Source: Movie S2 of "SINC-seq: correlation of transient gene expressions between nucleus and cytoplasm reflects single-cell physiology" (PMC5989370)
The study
The authors built a PDMS-on-glass microfluidic chip that holds one K562 human leukaemia cell at a narrow hydrodynamic trap. An electric field is meant to lyse the plasma membrane, draw cytoplasmic RNA away by isotachophoresis and leave the nucleus at the trap, so that the two RNA fractions can be sequenced separately.

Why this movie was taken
It records one numbered run (#55), provided with the quality-control material on fractionation. It is a single view of the channel junction, apparently transmitted light; whether any dye was used is not stated, nor whether this cell had sodium butyrate treatment. Channels are nominally 50 µm wide and 25 µm deep; the trap is the constriction, 3 µm wide and 5 µm long. There is no scale bar. The printed clock runs from 0.00 to 14.88 s; in the protocol voltage is applied just after t = 0, but this is not stated for this movie. The last frame is nearly black, possibly a fade-out.

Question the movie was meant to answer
What happens to the cell and its nucleus at the trap during the run, and where is the material over time?

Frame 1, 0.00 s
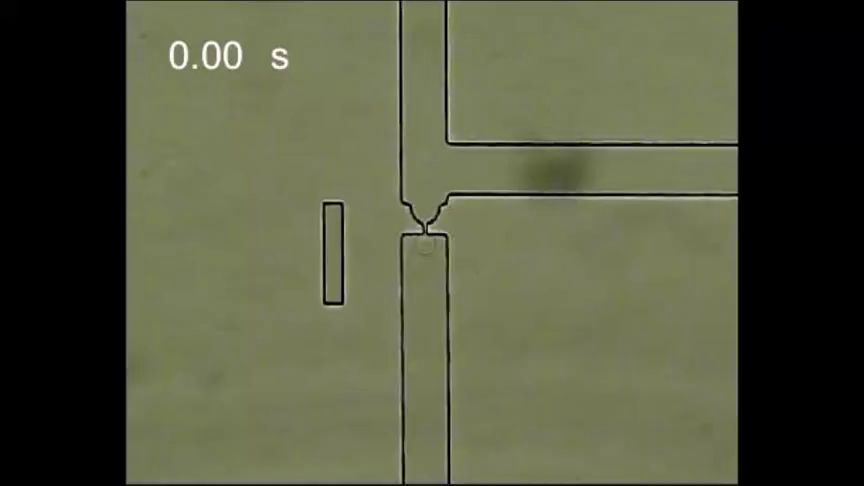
A single K562 cell, a non-adherent human leukaemia cell, sits against the mouth of the trap. Its round body is much wider than the 3 µm gap, so flow toward the constriction can press it there without carrying it through. Scaled to the 50 µm channel, it is roughly 20 µm across, plausible for one K562 cell.

The experiment exploits the cell's two membrane systems. A field across the narrow gap concentrates at the trapped cell and should permeabilise the thin plasma membrane. Cytoplasmic RNA, being negatively charged, can then migrate toward the anode and be focused by isotachophoresis. The nucleus, large and held together by lamina and chromatin, should be left at the constriction with its own RNA.

At clock zero the cell still looks intact: its outline is faint, rounded and continuous, with no visible bulge through the gap or debris beyond it. That fits a cell before lysis, though membrane integrity is not directly tested. Contrast here probably comes from refractive index, so the nucleus is not resolved and RNA itself would not be seen. The blurred dark patch in the side channel is already present and is probably out-of-focus dirt, so it should not be read as released cytoplasm.

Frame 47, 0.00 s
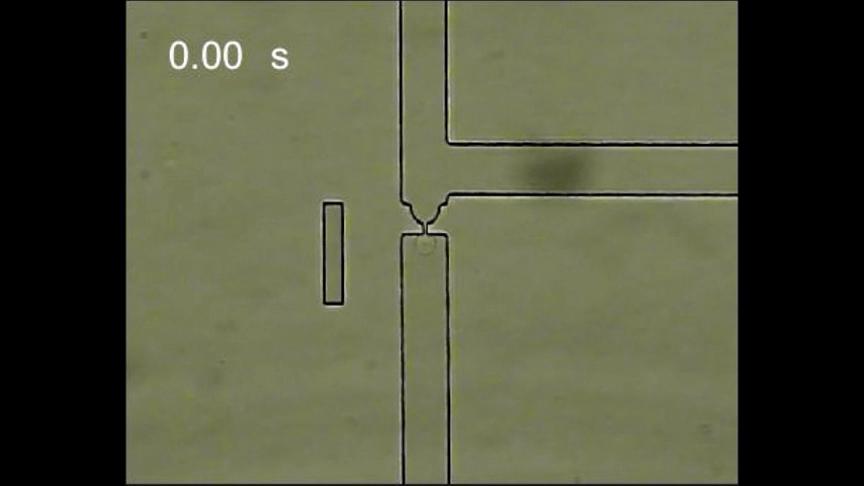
The K562 cell has not visibly changed: it remains round, with a continuous outline, seated at the mouth of the trap, and nothing has bulged through or emerged beyond it. Because the clock is still at 0.00 s, this is probably a single image held as an opening still, so it cannot show how stably the cell is trapped or how long its membrane stayed intact. The slightly crisper cell edge is best put down to video compression settling, not to swelling or a change in the membrane.

What this gives us is a clearer pre-lysis reference. The cell's whole visible volume, cytoplasm and unresolved nucleus together, lies on the entry side of the constriction. If the field later permeabilises the plasma membrane, the likely signs are a loss of that smooth outline, a change in the cell's size or contrast, and perhaps a denser nuclear remnant left at the gap.

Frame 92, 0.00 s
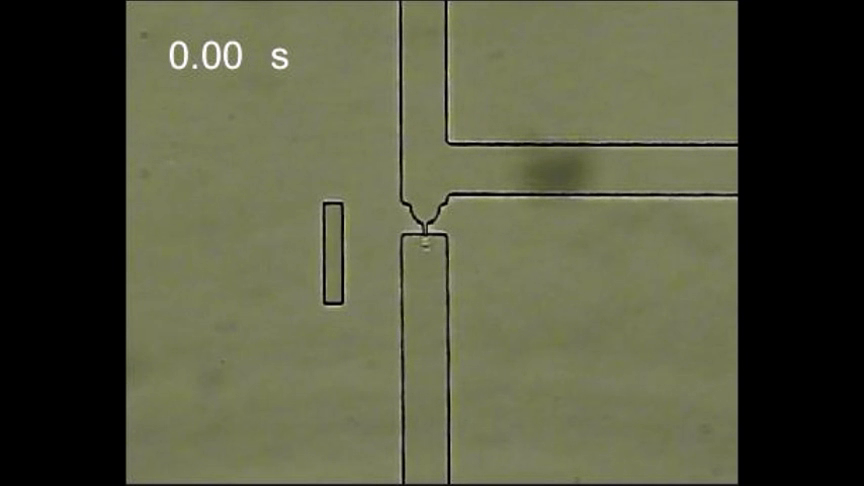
The K562 cell has abruptly lost its rounded outline, most simply because its plasma membrane has ruptured. The smooth body, about 20 µm across, is replaced by an uneven, strongly refracting remnant, with a core about 10 to 15 µm wide, lined up with the gap and touching its mouth. The loss of form is confined to the cell, while the channel around it is unchanged, so it is not an image-wide effect. A field would act hardest just here, on the gap axis. In other cells, strong fields open membrane pores within microseconds to milliseconds. The views before this appear to be one held image and the clock still reads 0.00 s, so the true duration, and any swelling or blebbing beforehand, are unknown.

The remnant is probably the nucleus with some attached cytoskeleton, since lamina and chromatin would resist a field that breaks the membrane, but its identity is not shown. In the study's dye-stained companion movie, a similar loss of roundness coincides, within about 0.2 s, with a plume of stained nucleic acid passing through the gap while a bright body stays behind. Soluble cytoplasm is probably leaving the same way here, but without a stain neither the RNA nor its direction can be seen. The cell squeezing through whole is less likely, as no body appears on the far side.

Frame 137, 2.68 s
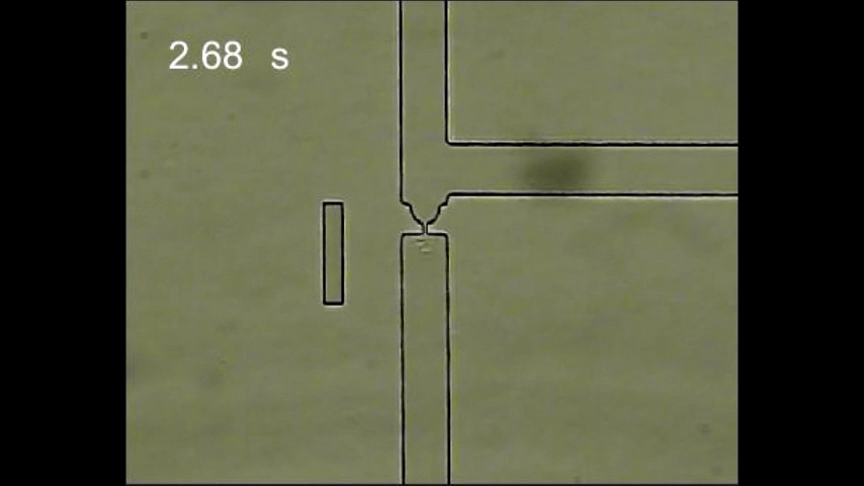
The lysed K562 remnant stays pressed against the mouth of the trap and keeps changing shape, while losing optical contrast. At 0.96 s it is a ragged body about 25 µm wide, at 1.82 s a skewed wedge, and at 2.68 s two fainter patches. None of these has the smooth ring of the original cell, so the membrane has not visibly resealed. Contrast in the remnant drops by roughly 40% from its value just after the outline was lost. Escape of refractile cytoplasm would do this, though spreading or leaving the focal plane could contribute.

Chromatin and lamina are too large and cohesive to pass a 3 µm gap easily, so a nucleus held back with some cytoskeleton is the likeliest identity. In the dye-stained companion movie, stained nucleic acid pours through the gap for about 2.6 s after lysis while the body behind it becomes lobed and keeps reshaping. A similar release would fit this period, but here it is invisible. No body appears beyond the gap, and the patch in the side channel has not moved, which argues against it being released cytoplasm.

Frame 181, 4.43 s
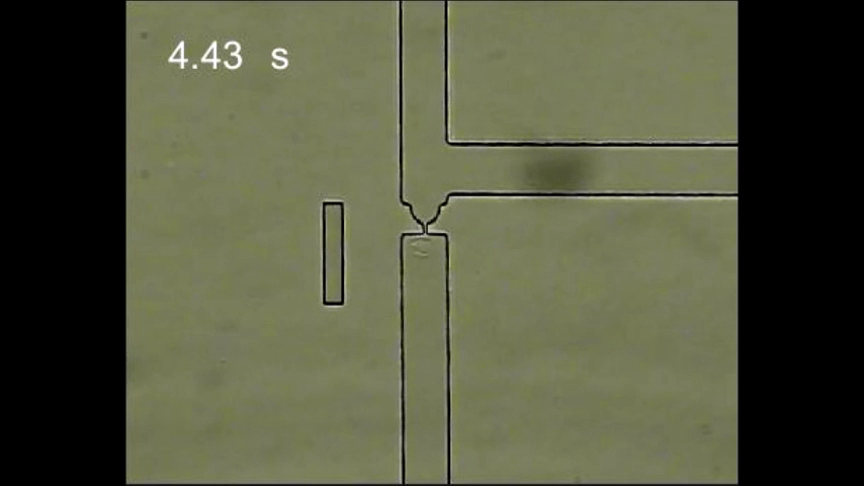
The lysed remnant is still held on the entry side of the trap, with no passage through the gap. It keeps reshaping: its contrast falls to its lowest at 3.56 s, then partly recovers at 4.43 s as curved edges spanning roughly 20 µm in the same place. A soft remnant that turns, spreads or shifts in focus would fade and return like this, so the dip need not mean that material left and came back. In the dye-stained companion movie the trapped remnant also changes outline continually for seconds after its RNA has gone, which suggests a loose body jostled by field and flow.

Staying put fits a nucleus whose lamina and chromatin resist being drawn through 3 µm, while small, soluble RNA could leave unseen. The span is close to the whole original cell, so some cytoplasm, membrane or cytoskeleton may still surround the nucleus, or the nucleus may have swollen or flattened against the wall. The unlabelled view cannot separate these.

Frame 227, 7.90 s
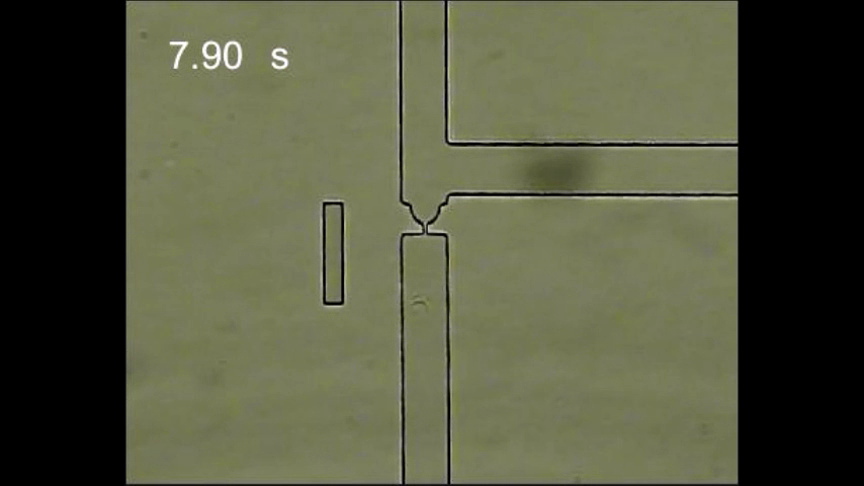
The nucleus-containing remnant, probably the nucleus with some residual cytoplasm, has come off the trap and is travelling back along the channel it entered by. It stays at the mouth through 6.16 s, is about 30 µm back at 7.03 s and about 65 µm back at 7.90 s. At this speed, roughly 40 µm per second, it probably let go near 6.5 s. It moves as one compact body, about 20 to 25 µm across including its optical fringes, with no visible trail. That coherence would fit chromatin and lamina holding the nucleus together.

In the study's dye-stained run, nucleic acid goes through the gap, so a field of that polarity would pull a negatively charged nucleus toward the trap. If this run used the same polarity, the retreat needs bulk flow, by pressure or electroosmosis, or a changed field. In run #69, labelled an unsuccessful fractionation, the lysed body drifts back from the outset, at about 24 µm per second once under way. Backward flow may therefore be present early here too, with the remnant held against it by contact or a strand caught at the gap until that gave way. Deliberate release by the operator is equally possible, and the RNA remains invisible.

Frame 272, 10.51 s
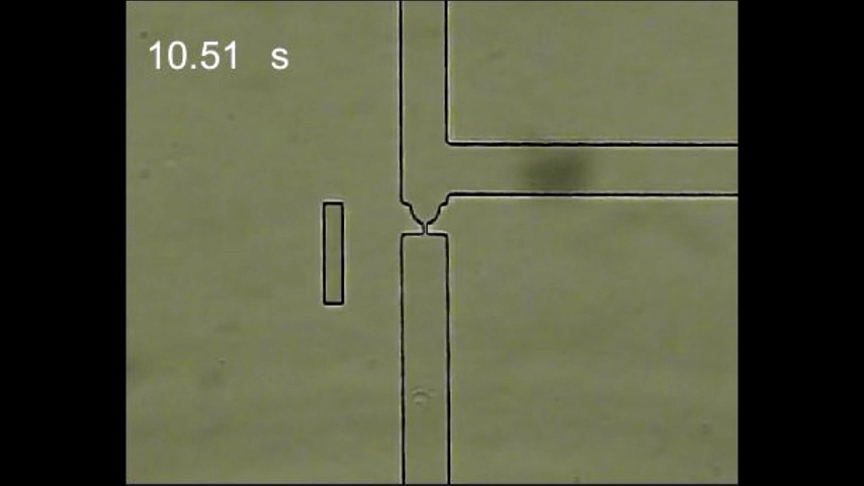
The nucleus-containing remnant keeps travelling away from the trap, from about 65 to 175 µm back along its entry channel. Its average speed is about 41 µm per second, close to its speed just after release and with no clear slowing. A body this small has essentially no momentum in water, so something is still driving it; diffusion would be far too slow.

In the study's dye-stained run the field draws nucleic acid through the gap, which should also pull the negatively charged nucleus toward it. If the field here has the same polarity and is still on, this retreat means that opposing bulk flow, probably electroosmosis or pressure, outweighs electrophoresis. RNA, small and highly mobile, could still win against the same flow, so the two fractions would move in opposite directions.

The body remains compact, roughly 20 to 25 µm across with its fringes, without a trail or obvious fragments. That fits a nucleus held together by lamina and chromatin, with some cytoplasm perhaps still attached. Its changing edges could reflect tumbling or compression. The nuclear material therefore appears to be leaving in one piece, while the RNA's location remains unseen.

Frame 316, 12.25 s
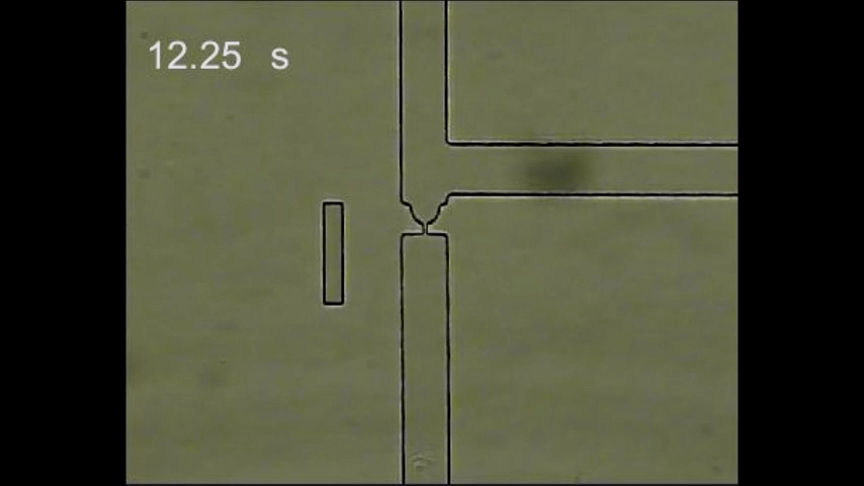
The nucleus-containing remnant keeps moving away from the trap as one body, going from about 175 to 250 µm back along its entry channel and nearing the end of the visible stretch. It covers similar distances in each step, averaging about 44 µm per second, close to its speed since release. The field and flow disturbance from the gap should fade within roughly a channel width, so steady motion this far out fits a sustained push along the uniform channel. Constant speed alone does not identify that push; bulk flow is favoured only if the field polarity matches the dye-stained companion run, where nucleic acid goes the other way, through the gap.

No lasting trail or separate fragment appears, and nothing cell-sized remains at the gap. The nuclear material is therefore probably parting from the trap in one piece, which could allow it to be collected separately. Residual cytoplasm may travel with it, and the RNA is unseen. The overall dimming affects the whole image, so it is not a change in the remnant.

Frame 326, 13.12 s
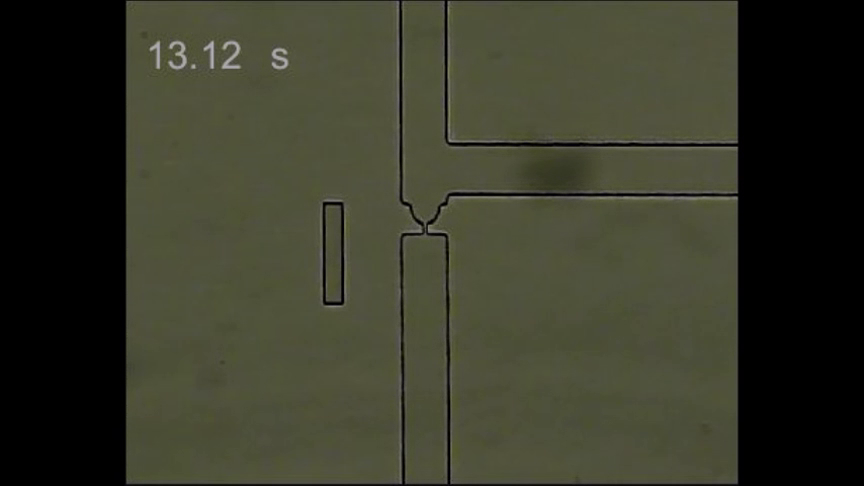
The nucleus-containing remnant has left the visible stretch of channel. It was about 250 µm from the trap and at the end of the view at 12.25 s, and it is gone by 13.12 s. At about 40 µm per second it would cover roughly 35 µm in that time, more than the 25 to 30 µm it had left. Continued transport therefore explains the disappearance, with no need for the remnant to burst, although the exit itself falls between views. The image is dimming, but the channel walls are still sharp, so fading alone is unlikely to have hidden it.

Nothing cell-sized is left at the gap or on either side of it, so no large piece of the cell appears to have stayed behind. The nucleus, if that is what this was, was held only temporarily and has probably been carried toward a downstream reservoir. The movie can no longer follow its integrity, and the RNA fractions remain unseen.

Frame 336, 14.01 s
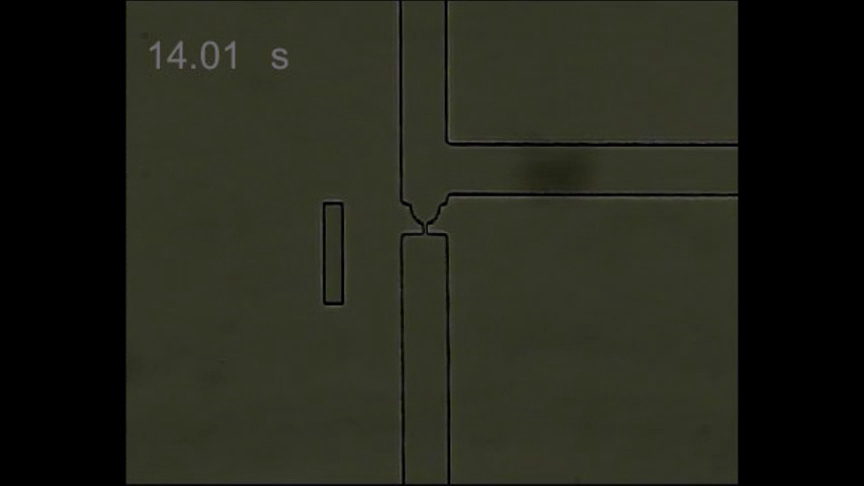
Nothing of the K562 cell can be seen in the view any more, and nothing visibly changes over this interval. The nucleus-containing remnant does not come back into the channel, so the push that carried it off has not visibly reversed. If it kept its speed of about 40 µm per second, it is now some tens of micrometres beyond the visible stretch. The dimming affects the clock lettering as well, so it is a fade-out rather than biology.

The trap looks clear, with no clump or strand at the gap. Spilled chromatin is sticky and often clings to surfaces, so this weakly supports the nucleus having left whole, although thin DNA would be invisible in this unlabelled view. The patch in the side channel still has not moved, which again fits dirt rather than released cytoplasm. Whether RNA was extracted cannot be judged from these images and would need a nucleic acid stain or the sequencing itself.

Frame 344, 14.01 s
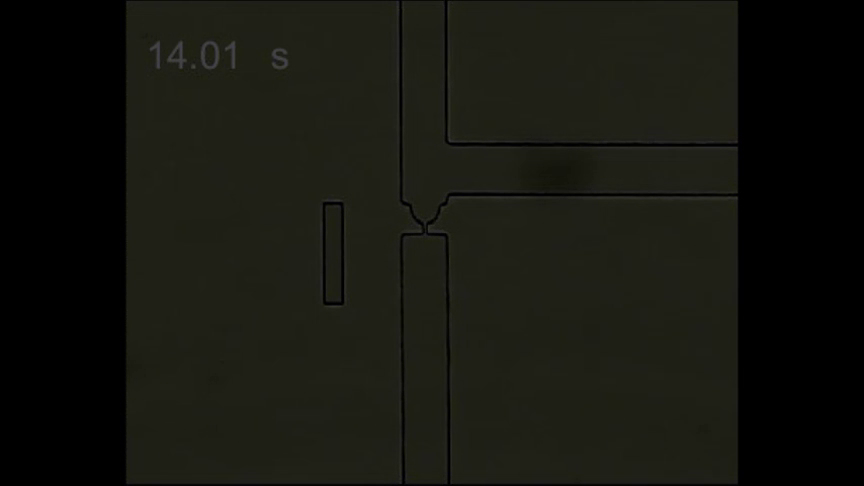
No part of the K562 cell is visible, and nothing biological changes here. The clock stays at 14.01 s while the image fades, so this is probably the same recorded moment and adds no observation time. It therefore cannot strengthen the case that the trap stays empty or that the departed remnant does not return.

What stands is that the cell lost its smooth outline by the start of the running clock, the nucleus-containing body stayed at the trap until at least 6.16 s, and it then left. Cytoplasmic RNA therefore probably had about six seconds to leave while the nucleus was held. In the study's dye-stained run, the front of the released nucleic acid runs about 200 µm per second along the far channel, and the plume past the gap fades to background about 2.6 s after lysis. If this run behaved alike, six seconds would have been ample. The RNA's departure itself is not shown in this view.

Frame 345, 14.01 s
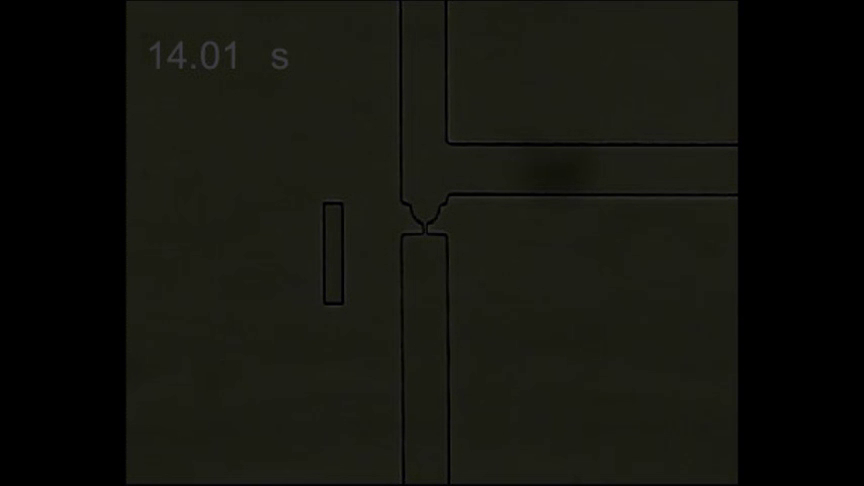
No part of the K562 cell is visible, and the system shows no change: the clock still reads 14.01 s while the whole image dims further. This is the same recorded moment fading out, so it adds no time in which the nucleus-containing remnant could be seen to return or the trap to stay clear.

Brightening the image still shows a sharp gap with no cell-sized body, clump or strand on either side, which agrees with the remnant having left in one piece. It does not show whether that body was a bare nucleus, a nucleus with cytoplasm still attached, or a partly opened cell. Thin DNA and soluble RNA would give almost no contrast in this unlabelled view, so an apparently empty trap does not mean that all nucleic acid has gone.

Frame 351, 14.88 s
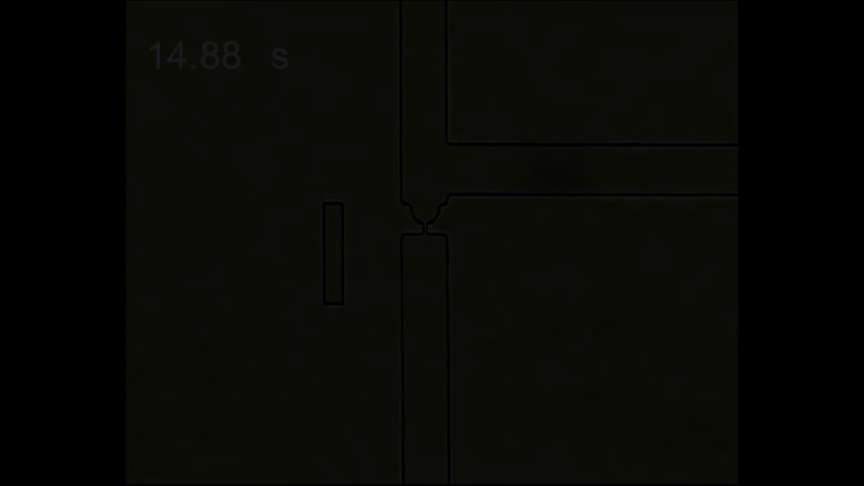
No part of the K562 cell is visible, and the system shows no change as the clock moves from 14.01 to 14.88 s. This is a genuinely later moment, so it adds a little evidence that the nucleus-containing body has not been pushed back toward the trap. At its earlier speed it would now be roughly 70 to 80 µm beyond the view. The near-black image preserves the channel walls but could hide something as faint as this body, so the empty channel is weak evidence here.

Over the whole run, the cell abruptly lost its rounded outline by the start of the running clock and never regained it. The ragged remnant then stayed on the entry side of the gap for about six seconds and travelled back along its entry channel in one piece. That fits a plasma membrane opened by the field and a nucleus kept whole by lamina and chromatin, with some cytoplasm perhaps still attached. Lysis is strongly suggested by the change in form, but the remnant's identity and the RNA extraction are not directly shown.

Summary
The system uses a K562 cell's two compartments. A field across a 3 µm gap should open the plasma membrane and draw out negatively charged cytoplasmic RNA, while lamina and chromatin keep the nucleus too large and cohesive to follow. The cell is first round, about 20 µm across, and seated at the gap. While the clock still reads 0.00 s, its smooth outline is abruptly replaced by an uneven, strongly refracting remnant at the mouth of the gap, which suits membrane breakdown; the smooth outline never returns. The remnant reshapes and fades in contrast to 3.56 s, partly recovers at 4.43 s, and stays at the mouth through 6.16 s. It then moves back along the entry channel as one compact piece, probably the nucleus with some residual cytoplasm. It is about 65 µm away at 7.90 s, 175 µm at 10.51 s and 250 µm at 12.25 s, and is out of view by 13.12 s. Its steady speed near 41 µm per second requires a sustained push, most simply bulk flow. Nothing cell-sized crosses the gap or remains there.

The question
The movie answers this partly. It is clear about the visible body: it is held at the trap until at least 6.16 s, retreats between 7.03 and 12.25 s, and is gone at 13.12 s. It supports lysis at the start of the run, because the outline is lost in one step and only at the cell, but the opening views are a held image, so the speed of rupture is not resolved. It does not identify the body as a nucleus, and it does not show the RNA, since no labelled signal is visible. The companion movies help. In the dye-stained run, nucleic acid passes through the gap within about 0.2 s of lysis and the plume fades after about 2.6 s, while a bright body stays at the trap for more than six seconds. In run #69, labelled unsuccessful, the lysed body is already off the trap at the first view after lysis. Here it is held for about six seconds, long enough for such a release to finish, so its later departure need not mean that fractionation failed; it could be deliberate release or late loss of hold. The fading frames from 14.01 s add little.

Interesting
1. The body leaves as one piece, with no trail or visible strand. This could mean that the lamina and envelope withstand the field. Confidence is moderate for one compact body, low for an intact envelope. Test: a DNA dye plus a nuclear-localised fluorescent protein, whose leakage would report envelope rupture.

2. The departing body, about 20–25 µm across including its optical fringes, is no smaller than the original cell, and K562 cells average about 16 µm (PMC10456395). Cytoplasm, endoplasmic reticulum or cytoskeleton may remain attached, leaving cytoplasmic RNA in the nuclear fraction, or the nucleus may have swollen or spread. Confidence is low, because the edges are faint and fringed. Test: membrane, actin and DNA dyes, and measurement of mitochondrial and other cytoplasmic transcripts in the nuclear fraction of this run.

3. The body retreats at nearly constant speed after seconds of holding, whereas in run #69 a similar body drifts the same way, at about 24 µm per second, without any visible hold. Backward flow may thus be common to both runs, and retention may depend on how firmly the remnant is caught at the gap. Alternatively, the operator may have switched conditions. Confidence is high for the motion, low for its cause. Test: record voltage and pressure alongside neutral tracer beads, comparing intact cells with isolated nuclei.

